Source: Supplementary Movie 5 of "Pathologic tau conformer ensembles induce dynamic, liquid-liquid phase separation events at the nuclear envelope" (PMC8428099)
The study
The authors add brain material containing misfolded tau to cultured human cells that make a fluorescent tau reporter, and use live imaging and other assays to study how the reporter tau and the cells respond.

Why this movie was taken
It is part of the live-cell description of seeded cells. The cells are an HEK293-derived clone (DS1) stably expressing the four-repeat domain of human tau with two disease mutations (P301L and one written as V337M or V377M), fused to YFP. They were seeded with S1 brain fractions from aged TgTau P301L mice with neurological signs; the Methods give live imaging at 6 days after seeding. Single greyscale panel, confocal: brightness reports tau-YFP, diffuse where the tau is dispersed and bright where it is concentrated. This is a middle focal plane (Z7); Supplementary Movie 4 shows the same cells on a lower plane (Z4), so objects may enter or leave focus. One frame every 5 min; the printed clock runs from 00:00 to 04:30 (h:min), although the caption says 5 h and 60 frames. Scale bar 10 µm.

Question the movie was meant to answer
How do the tau-YFP signals in seeded cells behave over several hours, in shape, number and position, as seen on this plane?

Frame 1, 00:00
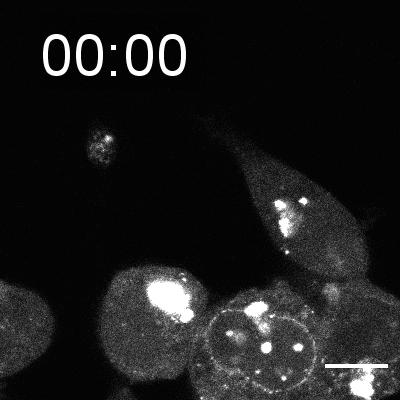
These HEK293-derived cells continuously make a YFP-tagged four-repeat fragment of human tau. The fragment contains the microtubule-binding repeats that can also form the core of tau filaments, and its mutations make it prone to misfold. Dispersed tau gives an even haze. From other work, misfolded brain tau that enters a cell can template the soluble reporter, which then joins growing assemblies. Only the reporter is visible here, not the mouse seed. The movie asks whether these assemblies stay fixed or move, merge, split or dissolve.

Six days after seeding, conversion is well established but differs between cells. The rounded cell holds one very large inclusion with a smaller lobe, while the tapering cell carries several compact deposits around a hazier patch. Both keep diffuse tau, so a soluble pool remains. The cell at far left shows almost only diffuse tau, at least on this plane.

The neighbour of the rounded cell has tau along a thin, beaded rim that probably marks its nuclear envelope. Compact foci lie within that outline, apparently in the nucleus, and a larger deposit sits at a notch in the rim, perhaps pressing on the nucleus. In another HEK tau reporter line, perinuclear rings and then nuclear aggregates follow cytoplasmic ones (PMC12934672). The small speckled body looks isolated only on this plane: on the lower plane of the same cells it is a tau-filled swelling on a thin beaded thread that reaches the rounded cell.

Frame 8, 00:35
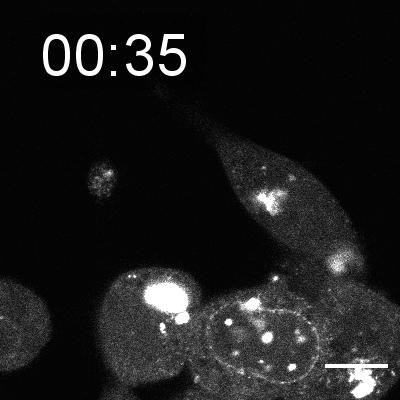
The tau assemblies rearrange within minutes while their larger masses persist, so the cells hold a mobile population alongside stable inclusions. In the tapering cell, two main deposits repeatedly change shape and draw together into one irregular cluster. This is probably cytoplasmic flow or motor-driven gathering, though confocal sectioning cannot distinguish true fusion from close packing. The cell meanwhile shifts toward its thin process, so its cargo is carried along as well as rearranged. At its rounded end another deposit comes into focus from 00:05, where a dimmer cell lies close behind, so its host is uncertain.

The tau-filled swelling moves about 5–6 µm toward the rounded cell by 00:35. The thread it rides on runs mostly below this plane. The rounded cell keeps its huge inclusion and attached lobe almost in place, while small deposits change position around them, consistent with fragments or separate small aggregates moving in the cytoplasm.

In the neighbour, most foci inside the nuclear outline roughly keep their arrangement, suggesting restricted movement. One near the far side gives way to two or more dimmer spots, through splitting or leaving the focal plane. The notch in the rim becomes shallower although the deposit remains beside it, so any indentation is not fixed. A small focus also appears in a surface bulge and is still there at 00:35.

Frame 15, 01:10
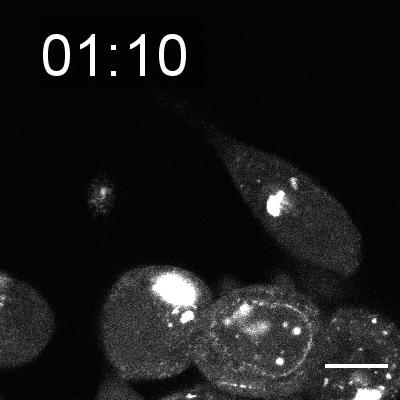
The tapering cell packs its tau further on this plane: its loose cluster tightens into one dense mass, with a small satellite beside it. The lower plane holds one compact mass throughout, so much of this change is rearrangement or tilting at the mass's upper face rather than assembly from scattered pieces. The deposit at the cell's rounded end vanishes between 00:45 and 00:50 with no rise in diffuse tau. It does not appear on the lower plane either, so it most likely moved upward out of focus rather than dissolved. Its host remains uncertain, because a dim second cell lies there.

In the rounded cell, small pieces collect around the lobe, which now sits apart from the enduring giant inclusion. The swelling on the thread comes about 3 µm closer to it.

In its neighbour, the nuclear rim fades on one side and the central focus softens into haze while others stay sharp, so the nucleus is probably tilting or shifting in depth. The far-side focus becomes compact again, weakening the case for splitting. The bulge focus is gone by 00:40.

The lower-right cell draws back and shows scattered foci by 01:00, either inclusion fragments or aggregates entering the plane. The far-left cell also reveals deposits, so it was not aggregate-free.

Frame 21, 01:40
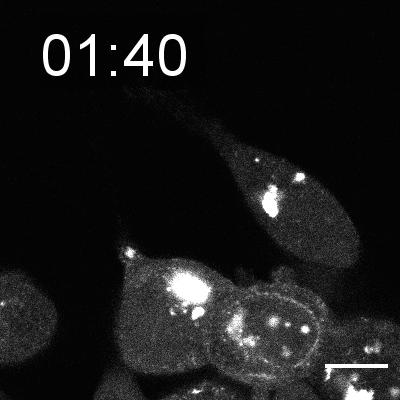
A tau-filled swelling reaches the rounded cell along a thin thread. It travels about 10 µm, at roughly 0.3 µm/min until 01:35; the cell's near corner sharpens toward it, and by 01:40 the two are joined with a faint strand trailing beyond. The lower plane shows that this strand is a beaded thread still spanning from the cell to beyond the field, so the swelling moves along a persisting connection rather than being hauled in on the tip of a shrinking process. This fits a bulge carried along a tunnelling-nanotube-like extension; membrane 'gondolas' of this kind travel along nanotubes and merge with the body in model vesicles (PMC6627088). The far end is out of view, so the donor is unknown. The giant inclusion persists, and small pieces still shuffle around its lobe.

In the tapering cell, the satellite links to the main mass around 01:30, then separates again, so contact here did not become lasting fusion.

In the neighbour, the central haze resolves into a sharp focus by 01:20, while a lower focus dims from about 01:30. Opposite changes within one nucleus fit tilt or depth shifts better than dissolution. The notch deposit spreads into a curved band along the nuclear edge.

The lower-right cell's scattered foci gather into a clump by 01:30, which then loosens or drops out of focus.

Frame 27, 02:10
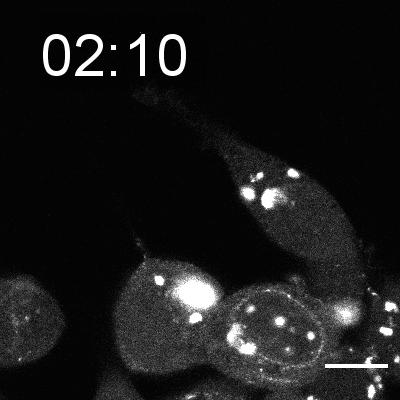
The rounded cell takes the tau-filled swelling into its body: the bright focus passes from the corner into the cytoplasm by 01:45, then drifts toward the giant inclusion. The beaded strand outside stays, and on the lower plane it still spans to beyond the field, so a tau assembly has been delivered along a thread that outlasts the delivery. Tau moves along nanotubes between neurons in other work (PMC5096005), but here the donor is out of view. The focus has not merged with the inclusion.

The tapering cell's dense mass loosens around 01:45, and by 01:55 a separate compact deposit lies beside it. The lower plane shows one unbroken mass and no matching compact deposit, so this piece either split from the upper part or came down from above. Below the cell's rounded end, a large blurred deposit appears at 02:00 within a dimmer body. The rounded end stays distinct, so this is probably a second cell rather than an extension. The deposit could be the one lost at 00:50, which would support loss from focus rather than dissolution.

In the neighbour, another nuclear focus appears by 01:50 as the central one sharpens, again fitting nuclear tilt. The lower-right cell's clump gives way to scattered foci from 01:55 as a dark gap opens, probably through retraction plus depth shifts.

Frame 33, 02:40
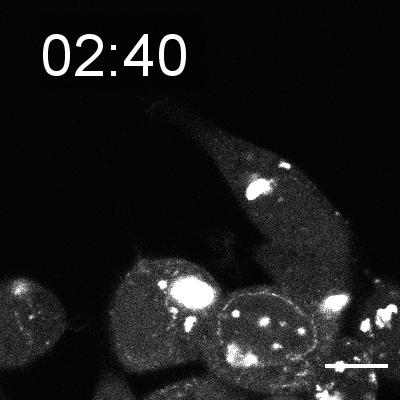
A second cell moves in against the tapering cell, bringing its own tau. Until 02:35 the tapering cell's rounded end is distinct from a dimmer body behind it. By 02:40 that body is as bright as the tapering cell and hides the boundary, while the lower plane shows a ruffled edge spreading separately there. The large deposit below the rounded end nearly vanishes by 02:25, then returns sharp at 02:40 inside the incoming body, so it almost certainly belongs to the second cell. Movement in depth explains this better than dissolving and rebuilding so large a deposit.

The tapering cell gathers its tau again: the separate deposit meets the main mass by 02:15 and cannot be told apart from it by 02:20. A small satellite shows at 02:25, but by 02:40 one dense mass lies nearer the process. The lower plane shows a single mass throughout, so pieces join and leave its upper part.

The rounded cell's outer strand fades from this plane by 02:35–02:40, but the lower plane still shows the thread. The focus it took in now lies close to the giant inclusion without merging, and fine fragments appear alongside.

In the neighbour, nuclear foci largely keep their arrangement while the lower one brightens, and the surface bulge shows a focus only from 02:20 to 02:35. The far-left cell's new, blurred deposit probably lies partly out of focus.

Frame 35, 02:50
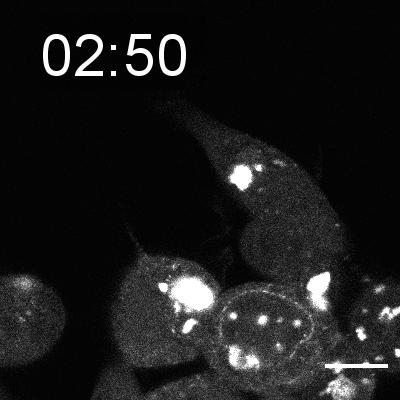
The second cell spreads along the tapering cell's inner side, appearing as a rounder, better-defined bulge. Its deposit moves about 2–3 µm with it, the blurred tail sharpens into a second lobe by 02:50, and the deposit now also shows on the lower plane, so an inclusion is coming down through the planes rather than growing.

In the tapering cell the main mass advances about 3 µm toward the thin process in ten minutes while the cell's far end shifts less than 1 µm. Its tau is therefore moved within the cell, perhaps by flow or motors, or pushed as the second cell presses in; whole-cell movement is not enough. Small satellites still rearrange around it.

The rounded cell's outer strand is again in this plane from 02:45. The focus taken in from the thread now abuts the giant inclusion, though contact does not prove fusion.

The neighbour's nuclear foci keep their spacing while their line turns by about 9°, its end near the rounded cell swinging toward the edge deposit, so the nucleus is probably rolling with its tau. The lower focus dims again. The lower-right cell's clumps loosen into scattered foci by 02:50, through dispersal or a depth shift.

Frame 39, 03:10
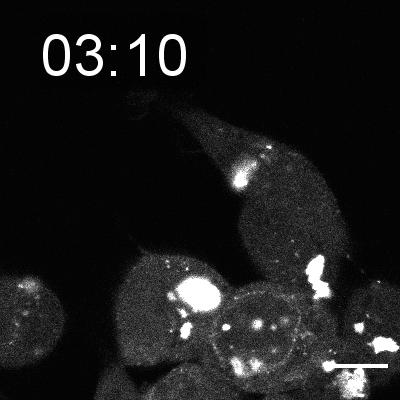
The second cell rounds out against the tapering cell, so the cleft between its bulge and the main tau mass rises toward the thin process. A dark seam on the lower plane separates the two bodies by 03:05, although no boundary shows here. In the second cell the deposit's other lobe sharpens by 03:00 and then angles sideways with the lobes still joined, as if linked aggregates were turning.

The tapering cell's main mass stays almost in place, its satellites string out toward the opposite edge, and by 03:10 it is dimmer and smeared. On the lower plane the mass had already faded between 02:50 and 03:05, before it dimmed here, and diffuse tau does not rise. An inclusion moving upward through the planes fits that order better than dissolution.

The lower-right cell gathers its scattered foci into one dense clump by 02:55, and it is still compact at 03:10, though a nearby deposit stays separate. Tau specks line up from this cell toward the paired cells from about 02:55 and remain in line at 03:10, probably on a thin process.

In the neighbour's nucleus, the far-side focus blurs as the small one beside it sharpens, again fitting tilt. The rounded cell keeps its giant inclusion while the focus taken in from the thread dims beside it, through either merging or focus loss.

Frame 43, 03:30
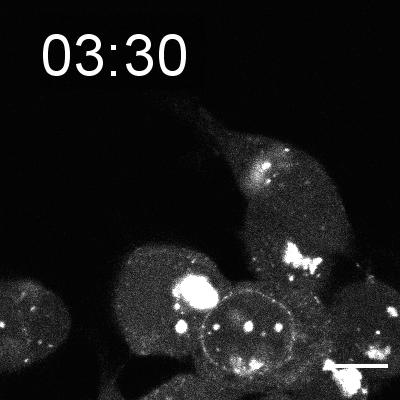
The second cell turns its large deposit without dispersing it. The two lobes are still compact at 03:15, look like a knobbly chain by 03:20 and seem joined only by a faint bridge at 03:25, then reappear as one angular cluster by 03:30, about 4 µm further in. On the lower plane the deposit stays one compact mass and grows larger in section as it goes, so the apparent breaking here is mostly sectioning through a cluster that is tilting and sinking. In the tapering cell, the main mass near the process blurs, partly recovers, then shows small sharp foci within haze; with no rise in diffuse tau, this still suggests depth movement rather than dissolution. The visible process narrows as the cleft between the two cells smooths.

In the neighbour, the nuclear rim becomes nearly complete while its foci shift together about 1.5–2 µm toward the rounded cell, strengthening the case that they are intranuclear. The far-side focus returns sharp, so its blurring was focus loss.

The rounded cell's outer corner smooths as its strand leaves this plane, although the thread is still there on the lower one. The lower-right cell's clump loosens again.

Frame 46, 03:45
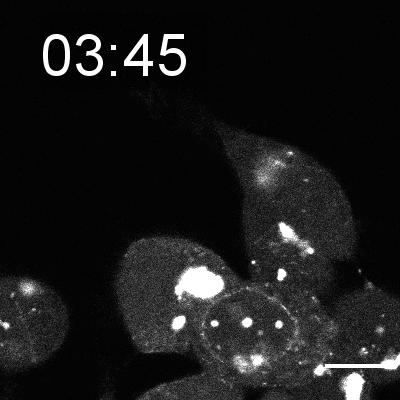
The second cell keeps its tau assembled while it moves in depth. Its cluster fades to a blur at 03:35, returns as two linked lobes at 03:40, then narrows and lies about 3 µm nearer the process by 03:45. The lower plane shows one compact mass at all these times, largest when this plane is faintest, so the blur is the cluster sinking below this plane and not dissolving. In the tapering cell, the main mass softens to haze, consistent with its being out of focus. These two masses lie in different cells, so turning of one nucleus cannot be carrying both.

Near the second cell's border with the neighbour, a blurred deposit sharpens by 03:40 and then moves about 3 µm, showing that a compact aggregate can travel separately. Its host cell is uncertain.

The neighbour's three nuclear foci hold their spacing, a clear contrast that suggests confinement. The rounded cell's giant inclusion broadens as the small satellite beneath it disappears, through joining or focus loss, while the larger lobe stays separate. The lower-right cell again packs scattered tau into a dense clump by 03:35.

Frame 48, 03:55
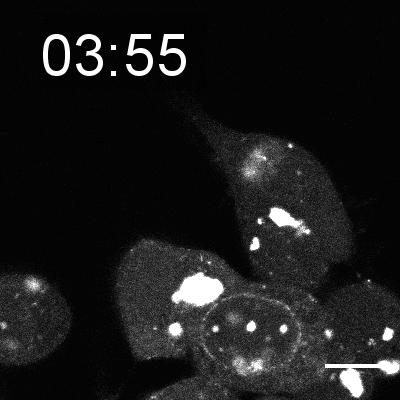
The second cell carries a compact tau aggregate through its cytoplasm faster than the rest of its tau. The border deposit whose host was uncertain travels about 6–7 µm to this cell's inner edge, in similar steps at 03:50 and 03:55, so it almost certainly belongs here and not to the neighbour. The large cluster advances only about 3 µm as a linked, tailed mass, so whole-cell movement alone cannot explain the difference. Motor-driven transport or cytoplasmic flow could. The cell's base rounds away from the neighbour. In the tapering cell, the mass near the process goes from blur to a few sharp specks, still fitting depth movement.

In the neighbour, three nuclear foci shift by about 1 µm or less with the rim and keep their spacing, supporting confinement. A hazy focus beside them probably lies out of plane.

The rounded cell's giant inclusion gains a pointed edge where a dim satellite sat at 03:50, suggesting attachment or overlap; its lobe stays separate. The lower-right cell's deposits again change place or depth.

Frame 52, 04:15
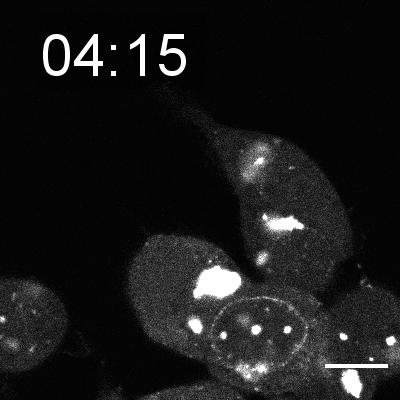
The rounded cell contracts its outer side and carries its tau inward. Its sharp lower corner rounds off by 04:05, and the giant inclusion and separate lobe both shift about 3 µm toward the neighbouring cells while keeping their spacing. Coordinated movement fits cortical contraction and shared cytoplasmic displacement better than each aggregate travelling alone. The neighbour's nucleus shifts only about 1 µm, its three foci still in order.

The second cell's fast-moving deposit stalls, blurs and sharpens, then lies about 2–3 µm back toward the base by 04:15. Its earlier run was therefore not sustained one-way transport; tethering, flow reversal or bidirectional motors could explain this. The large cluster pulls in its loose tail and becomes a bar by 04:05, with a small satellite apparently meeting its end, though a knob there at 04:15 leaves fusion unproven. The cluster fades from the lower plane by 04:10 while staying bright here, so the change of shape comes partly from the cluster rising.

The far-left cell's blurred deposit fades and the lower-right cell loses one sharp mass, leaving haze nearby. Without clear diffuse brightening, focus loss remains likelier than dissolution.

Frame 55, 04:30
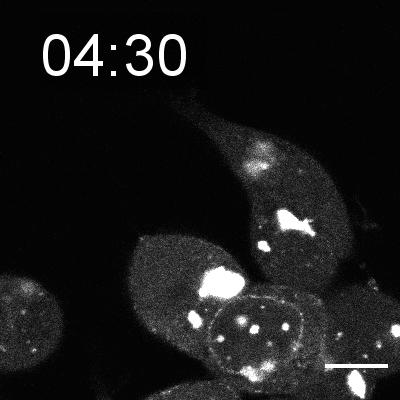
The second cell turns and reshapes its large tau cluster without breaking it up. The knob at the bar's end is no longer distinct by 04:25, as the bar tilts and becomes a broad head with a tapering tail that frays by 04:30. The cluster returns to the lower plane over the same ten minutes, so it is tilting or sinking. Linked aggregates being pulled and reoriented would fit, but ten minutes of contact does not prove fusion. The formerly fast deposit blurs at 04:20, then returns compact by 04:30 about 2 µm nearer the cluster. Such recovery again favours movement in depth over dissolution.

In the neighbour's nucleus, the hazy focus sharpens as the one nearest the rounded cell dims, while spacing holds, consistent with tilt of a confined set. The rounded cell keeps its giant inclusion and separate lobe. The lower-right cell's hazy mass gives way to scattered foci, through dispersal or focus loss.

Over the recording, large tau assemblies mostly persist while smaller ones move, join and part. One plane cannot establish true changes in number.

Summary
These HEK293-derived cells keep tau-YFP both dispersed and in assemblies. From other work, seeded tau templates the soluble reporter; that conversion was already established when filming began. In sampled frames, cells given non-transgenic brain material hold only diffuse tau. The rounded cell keeps one giant inclusion throughout; its lobe parts from it and touches it again before staying apart from about 02:35. A tau-filled swelling travels about 15 µm toward this cell by 01:35 and is taken in by 01:45. The lower plane shows it moving along a thin beaded thread that persists to 04:30, so this is transport along a nanotube-like connection, not a retracting process. The tapering cell's pieces gather and loosen (00:35–02:40) around one mass that stays compact on the lower plane, until it moves toward the process and out of focus. From 02:40 a second cell lies against the tapering cell; this plane hides the boundary, but the lower one shows a seam. Its large cluster is reshaped without being dispersed through 04:30, and a smaller deposit runs 6–7 µm by 03:55, then partly reverses. The neighbour holds foci inside a tau-marked rim, probably its nuclear envelope; they keep their spacing while their line turns about 30° (02:25–04:30). Cytoplasmic flow, motors, cell-shape change and nuclear turning probably contribute. Many fades reverse without a rise in diffuse tau, and several match changes on the lower plane, so depth movement explains them better than dissolution.

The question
Partly. Shape: the giant inclusion stays compact with modest changes in outline (00:00–04:30), while the second cell's cluster goes from two lobes (02:50) to a narrow linked chain (03:45) to a headed, tailed mass (04:30); much of that is tilt, because the lower plane shows one compact mass at 03:20–03:50. Position: assemblies move along a thread into a cell (00:00–01:45), within a cell (02:40–02:50, 03:45–03:55) and with cell-shape change (03:55–04:15), while nuclear foci move little relative to the rim. These points are clear. Number: visible deposits appear, join, part and vanish, but one plane cannot separate fusion, splitting or dissolution from focus changes. No complete clearance or permanent fusion is established. The printed clock also ends at 04:30, short of the stated 5 h.

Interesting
1. The swelling moves at about 0.16 µm/min on average, faster near the end, and the thread outlasts it. Tau fibrils in neuronal nanotubes average about 2.8 µm/min (PMC5096005), so a bulky membrane bulge like a gondola (PMC6627088) may move differently. Transport along the thread is clear; transfer from another cell is likely but unproven, since the far end is out of view. Test: a wider field, differently labelled donor and recipient cells, actin labels.

2. The neighbour's compact nuclear foci keep their spacing as they turn together. They could be anchored in nuclear bodies; in another HEK reporter line nuclear tau aggregates lie in nuclear speckles and follow a perinuclear ring (PMC12934672). Intranuclear position is likely. Test: lamin, DNA and SRRM2 labels with full z-stacks.

3. The neighbour's edge deposit lies above the nucleus at 00:00, beside it at 01:40 and below it from 02:50. From 01:20 to 02:25 the foci turn the opposite way to the deposit, and afterwards both turn the same way. Tau may first travel around the envelope, perhaps by dynein or with the centrosome, and later be carried by nuclear rolling. Moderate confidence in the displacement, low in the mechanism. Test: 3D tracking with lamin and centrosome markers, then nocodazole or dynein inhibition.

